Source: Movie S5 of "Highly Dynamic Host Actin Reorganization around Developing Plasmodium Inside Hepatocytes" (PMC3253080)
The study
The authors infect human hepatoma cells (Huh7) with sporozoites of the rodent malaria parasite Plasmodium berghei, and use live imaging to ask how the host cell cytoskeleton (actin and microtubules) behaves while the parasite develops inside a parasitophorous vacuole.

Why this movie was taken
It is one of a set of time-lapse recordings of individual parasites in the actin reporter line. The host cells stably express mCherry::β-actin (red in the left panel, grey alone in the right panel), which reports host actin. The parasite expresses GFP (green, left panel only). No knockdown or drug is mentioned for this movie. Widefield fluorescence, 63× objective, one image every 20 s, 37°C and 5% CO2. The printed clock gives hours post infection (h p.i.), from 10.50 to 11.72 h; consecutive frames can show the same printed time because the interval is so short. Scale bar 10 µm.

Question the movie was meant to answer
How do the host cell's actin signal and the parasite behave over this period, in space and time?

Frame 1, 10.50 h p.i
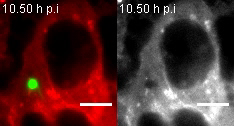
A Huh7 hepatoma cell is hosting a single *P. berghei* parasite about ten hours after sporozoite invasion. In infections of this kind, the sporozoite invaginates the host plasma membrane to form a parasitophorous vacuole, then loses its elongated, motile shape and rounds into a trophozoite before its nuclei start multiplying. The vacuole lies in the host cytoplasm, where actin could shield it, restrain it, help supply it or attack it. mCherry::β-actin reports both soluble monomer and filaments, so local brightening may mean assembly, although thicker cytoplasm can also raise the signal.

The GFP-expressing parasite is already a compact sphere roughly 3 µm across, lying a few micrometres from the host nucleus, which largely excludes the actin reporter. Faint GFP extensions trail from one side; they might be remnants of the sporozoite's ends or slender projections, and one frame cannot tell which. Host actin is diffuse through the cytoplasm, with dense patches near the nucleus and scattered puncta. At the parasite it shows only a small gap, as expected where the vacuole displaces cytoplasm, with a faint spot or two nearby and no continuous actin coat. The experiment now asks whether that actin stays indifferent or reorganises around the vacuole.

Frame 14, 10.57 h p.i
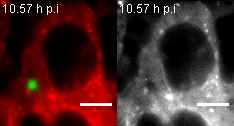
The host cell is remodelling its actin on a scale of minutes while the parasite stays put, so actin dynamics here are not yet clearly directed at the vacuole. Over about four minutes the dense patch beside the nucleus condenses from an elongated cluster into one compact spot. Puncta along the nuclear edge and in the thicker cytoplasm change shape and position between successive images. That speed fits short-lived filament assemblies, such as those on endosomes or other vesicles, though carriers moving through the focal plane would look similar.

At the vacuole, the actin gap persists between a small margin spot facing the upper cytoplasm and a loose actin patch lying just below. Both were already there at 10.50 h, and the lower patch is slightly stronger by the end. This could be early local assembly, but it is still discrete and no shell has formed. The parasite keeps its rounded form and its faint extensions, so those are not a momentary artefact. Its dimmer GFP probably reflects bleaching or focus rather than loss of viability.

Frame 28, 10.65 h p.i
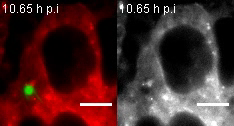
Host actin now assembles at the vacuole itself, in short bursts at changing places on its margin. The loose patch below the vacuole brightens and curves along the lower margin by 10.60 h, then disperses within about two minutes. Meanwhile a new spot on the side toward the nucleus's upper end draws out into a thin arc along the nucleus-facing edge at 10.62 h. By 10.64 h this has become a brighter, irregular patch on the upper margin, and it persists. One assembly front could be travelling around the vacuole, but the lower cup fades as the upper spot grows separately, so independent sites that turn over are more likely; the actin never encloses the vacuole. A local shape that follows the vacuole's edge argues for filaments rather than thicker cytoplasm.

As the patch brightens, the parasite and its actin gap shift by about 2 µm, partly with a smaller drift shared by the nucleus, leaving the patch on the trailing side. Actin may be pushing the vacuole, though host flow or a motor could also move it. The earlier picture of a stationary parasite with actin not clearly directed at it no longer holds.

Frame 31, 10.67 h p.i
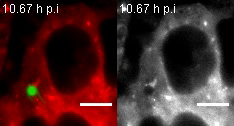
The host keeps its actin assembly at one sector of the vacuole for this minute instead of moving it round the margin. The patch stays anchored there and draws out into a branched streak about 3 µm long, its outer arm reaching away from the parasite into the cytoplasm while its base stays on the vacuole's edge. Filaments growing from, or bundled at, a site on the vacuole membrane would give this shape; an actin-coated host vesicle docked there is another possibility. The rest of the margin stays largely bare.

The vacuole is probably not being propelled now. Parasite, actin gap and nucleus all shift together by about 1 µm, so their spacing hardly changes, pointing to whole-cell or stage drift. Actin at the vacuole therefore need not move it, which weakens the pushing idea for this interval. The parasite keeps its round shape and extensions, with no visible sign of damage. Elsewhere, a cluster of puncta near the nucleus's upper end becomes one brighter spot, so actin turnover is not confined to the vacuole.

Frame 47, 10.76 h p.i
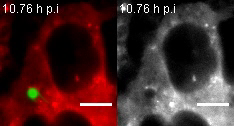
The host dismantles the actin streak at the vacuole, showing that this assembly is a burst lasting minutes rather than a growing coat. The streak is still strong at 10.68 h, reduced to a faint arm by 10.70 h and almost gone by 10.71 h, while the small spot beside it on the upper margin persists. Filament disassembly, or departure of an actin-coated vesicle, would explain this; focus alone is less likely because the actin gap stays visible. By 10.76 h, short arcs and spots mark the same margin again, perhaps a new round of nucleation at the same sector.

The round parasite drifts almost 1 µm further from the upper cytoplasm, which the nucleus does not share. It does so although the streak has gone, so this actin is not needed for all of its movement. Its GFP extension swings to point more toward the nucleus while the tip moves little, as if the far end were held in the cytoplasm.

Actin also gathers away from the vacuole: the compact spot beside the nucleus gives way at 10.70 h to a broader patch nearly 2 µm deeper in the cytoplasm, which then condenses. A new punctum within the nuclear outline brightens from about 10.71 h and elongates by 10.76 h. In widefield, that punctum probably lies above or below the nucleus, though intranuclear actin cannot be excluded.

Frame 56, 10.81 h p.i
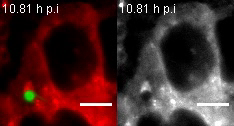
The host starts a second actin burst at the vacuole, apparently around the sector that held the earlier streak, so that side of the membrane may keep nucleation factors between bursts. Margin spots merge into a thin arc by about 10.77 h, then a cap by 10.78 h that hugs the vacuole edge. From 10.79 h the cap grows outward into a cone about 3 µm long, with its broad base on the vacuole and the rest of the margin largely bare. This progression favours new filament assembly at the vacuole over a docking vesicle.

The parasite ends roughly 1 µm further from the upper cytoplasm, away from the cone, while the nucleus drifts sideways and slightly the other way. That partly revives the pushing idea, but the displacement is small and uneven. The parasite stays round and keeps its extension.

The punctum over the nucleus blurs as puncta along the nuclear edge fade, so a focus shift probably contributes; this fits actin above or below the nucleus.

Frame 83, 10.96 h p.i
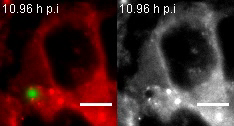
The host takes down its second actin burst at the vacuole, but more slowly than the first and with a change of form. The cone flattens by 10.84 h into a cap hugging the same sector, brightens along the edge at 10.86 h, condenses into an irregular patch by 10.88 h, and breaks into faint arcs and spots by 10.94 h. Filament turnover at a membrane that retains nucleators would probably produce this. One compact spot separates from the cap's end at 10.86 h on the side away from the nucleus, and by 10.94 h lies under the vacuole on the opposite margin. It slides only a little through the cytoplasm; mostly the parasite moves back past it. It is therefore probably not new nucleation at a second site, and no complete coat forms.

The parasite moves about 1 µm further from the cap while the cap is strong, until about 10.87 h, then returns about 1.5 µm as the cap loosens. The nucleus barely shares either movement. This fits actin pushing, with recoil as the push ends, though flow or a motor could do the same. It stays round; its GFP and extension blur together with a probable focus change, so retraction cannot be claimed.

Beside the nucleus, a weak punctum becomes a strong, persistent actin spot by 10.91 h, joining the older one. These host foci, possibly actin-coated organelles, outlast the bursts at the vacuole.

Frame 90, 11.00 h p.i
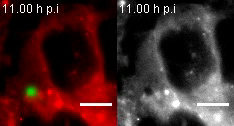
The host does not build a third burst from the spot that reached the vacuole's lower margin. The spot is already fading by 10.97 h and has gone by 10.98 h, leaving only soft, ill-defined actin patches beside the vacuole. A nucleation site whose filaments disassemble before they spread would explain this. Focus also seems to change around 10.98 h, as new puncta sharpen in the upper cytoplasm and the hazy cluster over the nucleus resolves into one point, so part of the loss may be the margin leaving the focal plane.

The parasite stays round in its actin gap and continues its slow return, gaining a little under 1 µm on the nucleus toward the upper cytoplasm. With no clear burst driving it now, recoil of displaced cytoplasm, flow or a motor would explain this better than a local push.

The two actin foci beside the nucleus stay bright throughout, the lower one swelling by about 10.98 h. Their persistence suggests stable, probably organelle-associated actin, regulated differently from the short-lived assemblies at the vacuole.

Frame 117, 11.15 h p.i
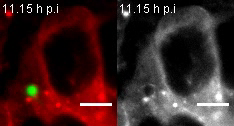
The host again concentrates actin at the vacuole, this time on the margin away from the upper cytoplasm, probably near the spot that faded at 10.98 h. A weak focus appears there by 11.03 h and persists at 11.05 h, softens as the plane drifts from about 11.07 to 11.13 h, and is compact and bright at 11.15 h. A thin, broken actin rim also follows the nucleus-facing edge. Renewed nucleation at the membrane would explain both, but the sudden sharpness at 11.15 h comes with refocusing, so their growth cannot be timed. The actin still does not form a dense shell.

The round parasite moves about 1 µm toward the upper cytoplasm by about 11.08 h, away from this lower actin, and then holds its place; a small step back at 11.15 h comes with the refocusing. The direction fits a push from below, or simply the end of its earlier return. Its GFP dims and then recovers, so focus rather than lost viability explains the dimming. The thin GFP extension is clear again at 11.15 h, so it had blurred rather than been retracted, and it points less toward the nucleus than before.

The lower focus beside the nucleus persists but blurs into a ring before sharpening again, so its earlier swelling was probably defocus too. A bright new actin spot beyond the nucleus may likewise have come into focus rather than assembled.

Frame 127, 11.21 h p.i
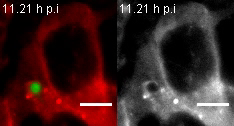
The host extends its actin around part of the vacuole again, turning a single focus into a crescent. The focus below the vacuole loosens and weakens until about 11.17 h. From 11.18 h a thin arc follows the margin facing away from the nucleus, while the focus becomes an irregular patch. By 11.21 h the arc is stronger and curves over the top of the vacuole, with the patch at its lower end. Local nucleation spreading along the membrane would explain this, although a sharper actin gap suggests focus contributes. The shell remains incomplete.

The parasite stays round, keeps its faint extension and moves nearly 1 µm toward the nucleus relative to the cell body, away from the crescent. This again fits actin pushing, but cytoplasmic flow or a motor could do the same.

Both foci beside the nucleus persist; the upper one dims only in the last image, too briefly to count as disassembly. The spot beyond the nucleus is gone by 11.16 h, consistent with brief passage through focus.

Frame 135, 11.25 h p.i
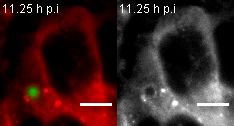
The host moves its actin assembly around the vacuole and then lets it thin out, so the crescent is another short-lived burst rather than the start of a dense coat. Within about a minute the arc extends from the far side over the top of the vacuole and down its nucleus-facing edge, so that at 11.22 h a thin actin rim runs around almost the whole margin, the closest yet to encirclement. The patch at its older end shrinks to a small spot by 11.23 h. New filaments forming ahead as older ones disassemble would explain this. By 11.24–11.25 h the rim is fainter and broken.

The parasite shifts about 1 µm away from the top arc, relative to the cell body, mostly early while that arc is clear. This fits a push, but flow remains possible. It stays round.

The upper focus beside the nucleus regains its brightness within the first minute and stays bright. The lower focus enlarges slightly at the end, perhaps through defocus.

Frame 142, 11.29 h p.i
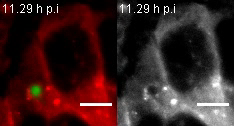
The host withdraws its faint actin rim from most of the vacuole and renews assembly on the side facing away from the nucleus, so the near-encirclement of the last few minutes does not mature into a coat. The rim fades by about 11.27 h as the small patch at its lower end draws out along the margin. By 11.28 h this is a short upright streak, and by 11.29 h a row of spots about 3 µm long. Brief nucleation at several neighbouring membrane sites would explain this, though focus could blur the weaker rim.

The round parasite moves about 0.6 µm toward the nucleus's side around 11.28 h, away from the streak. The upper focus and adjacent nuclear edge shift with it while the lower focus barely moves, suggesting local host-cell movement more than a push on the vacuole alone.

Across the nucleus, diffuse actin resolves into a compact bright spot from 11.27 h, through either clustering or refocusing.

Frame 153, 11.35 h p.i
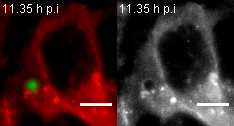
The host keeps its actin on one side of the vacuole as the parasite moves away from it, one of the clearest supports here for pushing. By 11.30 h the row of spots merges into a wedge-like patch against the lower margin. The parasite meanwhile travels about 1.5 µm along the nucleus's side toward the upper cytoplasm, mostly by 11.32 h, as fast as it moved during the first burst but in the opposite direction. The nucleus and upper focus barely move that way, so cell drift does not explain it; local flow or a motor still could. The patch stays nearly in place, breaking into spots below the vacuole by 11.34–11.35 h. A final sideways shift is largely shared with the nucleus, so it is drift.

A thin, faint rim outlines the vacuole at 11.35 h, probably because focus sharpened, but no dense coat forms. The parasite remains round. The upper focus dims somewhat while the lower one stays bright, and the actin cluster across the nucleus opens into a ring-like form with a separate spot, possibly actin around a vesicle.

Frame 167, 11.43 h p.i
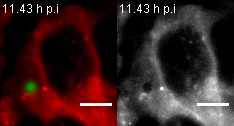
The host keeps actin at the same side of the vacuole, without extending it into a coat or visibly driving the parasite. The spots below the vacuole merge by about 11.38 h into a short streak reaching toward its lower edge. The streak weakens by 11.42 h, and a small loop-like patch occupies the site at 11.43 h. Repeated filament turnover at one membrane sector would produce this, though a neighbouring actin-coated vesicle could also form the loop.

The round parasite drifts less than 1 µm, mostly sideways along with the upper focus, then slightly back toward the patch. Actin here therefore does not always push the vacuole away.

The upper focus beside the nucleus becomes compact and brighter, while the lower one spreads, briefly recovers at 11.40 h and is only haze by 11.43 h. The ring-like cluster across the nucleus blurs too, so focal drift probably explains much of these losses, although disassembly remains possible. The faint rim's disappearance is equally ambiguous.

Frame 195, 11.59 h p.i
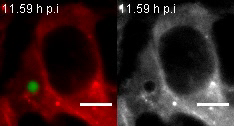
The host keeps its actin at the same sector below the vacuole for about ten minutes, but as a loose, changing cluster, neither spreading into a coat nor disappearing. The loop-like patch separates into spots by 11.46 h and looks softer at 11.51–11.54 h. By 11.59 h it is a short row of puncta leading from the vacuole's edge into the cytoplasm. Repeated nucleation near this membrane, or small actin-coated vesicles gathered there, would explain this.

The parasite stays round and shifts about 0.7 µm, largely with the nucleus, so nothing suggests pushing.

Between 11.54 and 11.56 h the focal plane jumps: the nucleus gains a smooth outline, GFP sharpens, and the upper focus vanishes as the lower one reappears at its hazy site. The two foci therefore lie at different depths, and much of their earlier dimming was focus rather than disassembly. The puncta over the nucleus vanish too, supporting actin above or below it rather than inside. The vacuole's gap sharpens, with at most a faint rim.

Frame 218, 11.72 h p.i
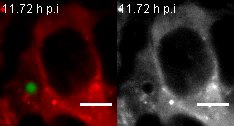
The host keeps renewing small actin assemblies at the same sector below the vacuole, and the movie ends with no dense coat. The row of puncta gathers into a few brighter spots by 11.63 h. These join into a short, bent streak touching the vacuole's lower edge around 11.65–11.67 h, then loosen into separate spots and haze by 11.72 h. Because the lower focus beside the nucleus stays compact throughout, large focus changes are unlikely, so this turnover is probably real. Persistent nucleators at that membrane, or nearby actin-coated vesicles, remain the best explanations.

The parasite stays round and shifts less than 1 µm, largely with the nucleus and lower focus, so this actin does not visibly push or harm it. Over the whole movie, pushing remains possible only for some bursts.

Across the nucleus, the actin spot broadens, opens into a ring by 11.67 h, then becomes an irregular patch, perhaps actin remodelling around organelles. Host actin dynamics are therefore not exclusive to the vacuole.

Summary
The Huh7 host cell repeatedly builds and dismantles small actin assemblies at the vacuole holding a rounded *P. berghei* parasite. At 10.50 h, mCherry::β-actin shows a gap where the vacuole displaces cytoplasm, with a margin spot and a loose patch below. That patch cups the lower margin and disperses by 10.63 h as a new patch forms on the upper margin, draws out into a branched streak and is almost gone by 10.71 h. A second burst on that side grows into a cap and cone (10.77–10.81 h) and breaks up by 10.94 h. Assembly later favours other sectors: a focus below the vacuole at 11.15 h, a crescent that becomes a thin, almost complete rim at 11.22 h and fades by 11.25 h, and a row of spots facing away from the nucleus at 11.29 h. From about 11.35 h, spots and short streaks recur below the vacuole until 11.72 h. Local nucleation and filament turnover probably explain these bursts. The parasite stays round, about 3 µm across, with no visible damage. It makes an excursion of about 4 µm away from the upper cytoplasm and back, while actin foci beside the nucleus last far longer.

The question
The movie answers partly. Host actin at the vacuole is local, asymmetric and transient: bursts last minutes, return to favoured sectors that change over time, and never form a dense, lasting coat. The frames at 10.64–10.71, 10.77–10.94, 11.18–11.25 and 11.29–11.72 h show this best. In another recording of the set (Movie S2), an actin ring closes around a parasite and is largely gone in about three to four minutes, so this reporter can show a full shell. Here the parasite moves outward while actin lies on its upper side (about 10.63–10.87 h) and back as actin passes to its lower side, little of which the nucleus shares. That ordering fits pushing, but the parasite also drifts when little actin is visible (10.71–10.76 and 10.97–11.00 h), so propulsion is unproven. Single-plane widefield with focus changes cannot exclude actin above or below the vacuole, nor separate filaments from actin-coated vesicles. One parasite cannot show how typical this is.

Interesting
1. Actin returns to the same vacuole sector after disassembly, then favours another. The membrane may hold patches of nucleators that relocate. Recurrence is fairly sure, the mechanism a guess. Confocal stacks with a vacuole-membrane marker and tagged Arp2/3 or formins, plus acute inhibition, would test it.

2. The parasite bears a thin GFP extension that blurs when focus is lost but is seen again at 11.15–11.21 h and faintly at 11.56 h. During the outward excursion it swings by about 45° toward the nucleus while its tip hardly moves, as if tethered, and later swings back. It could be a sporozoite remnant or a vacuole-associated tubule; in *P. berghei* liver stages, a dynamic tubovesicular network extends the vacuole membrane into the host cytoplasm [PMC5438358]. It looks shorter late on, but fading GFP could cause that. Volume imaging with parasite-membrane and vacuole-membrane markers would distinguish these.

3. Compact actin foci beside the nucleus persist for tens of minutes, and a cluster across the nucleus opens into rings. They may be actin on endosomes or lysosomes, possibly unrelated to infection. Persistence is fairly sure, identity unknown, and the rings could partly be defocus. Organelle markers, photobleaching recovery and uninfected controls would test this.

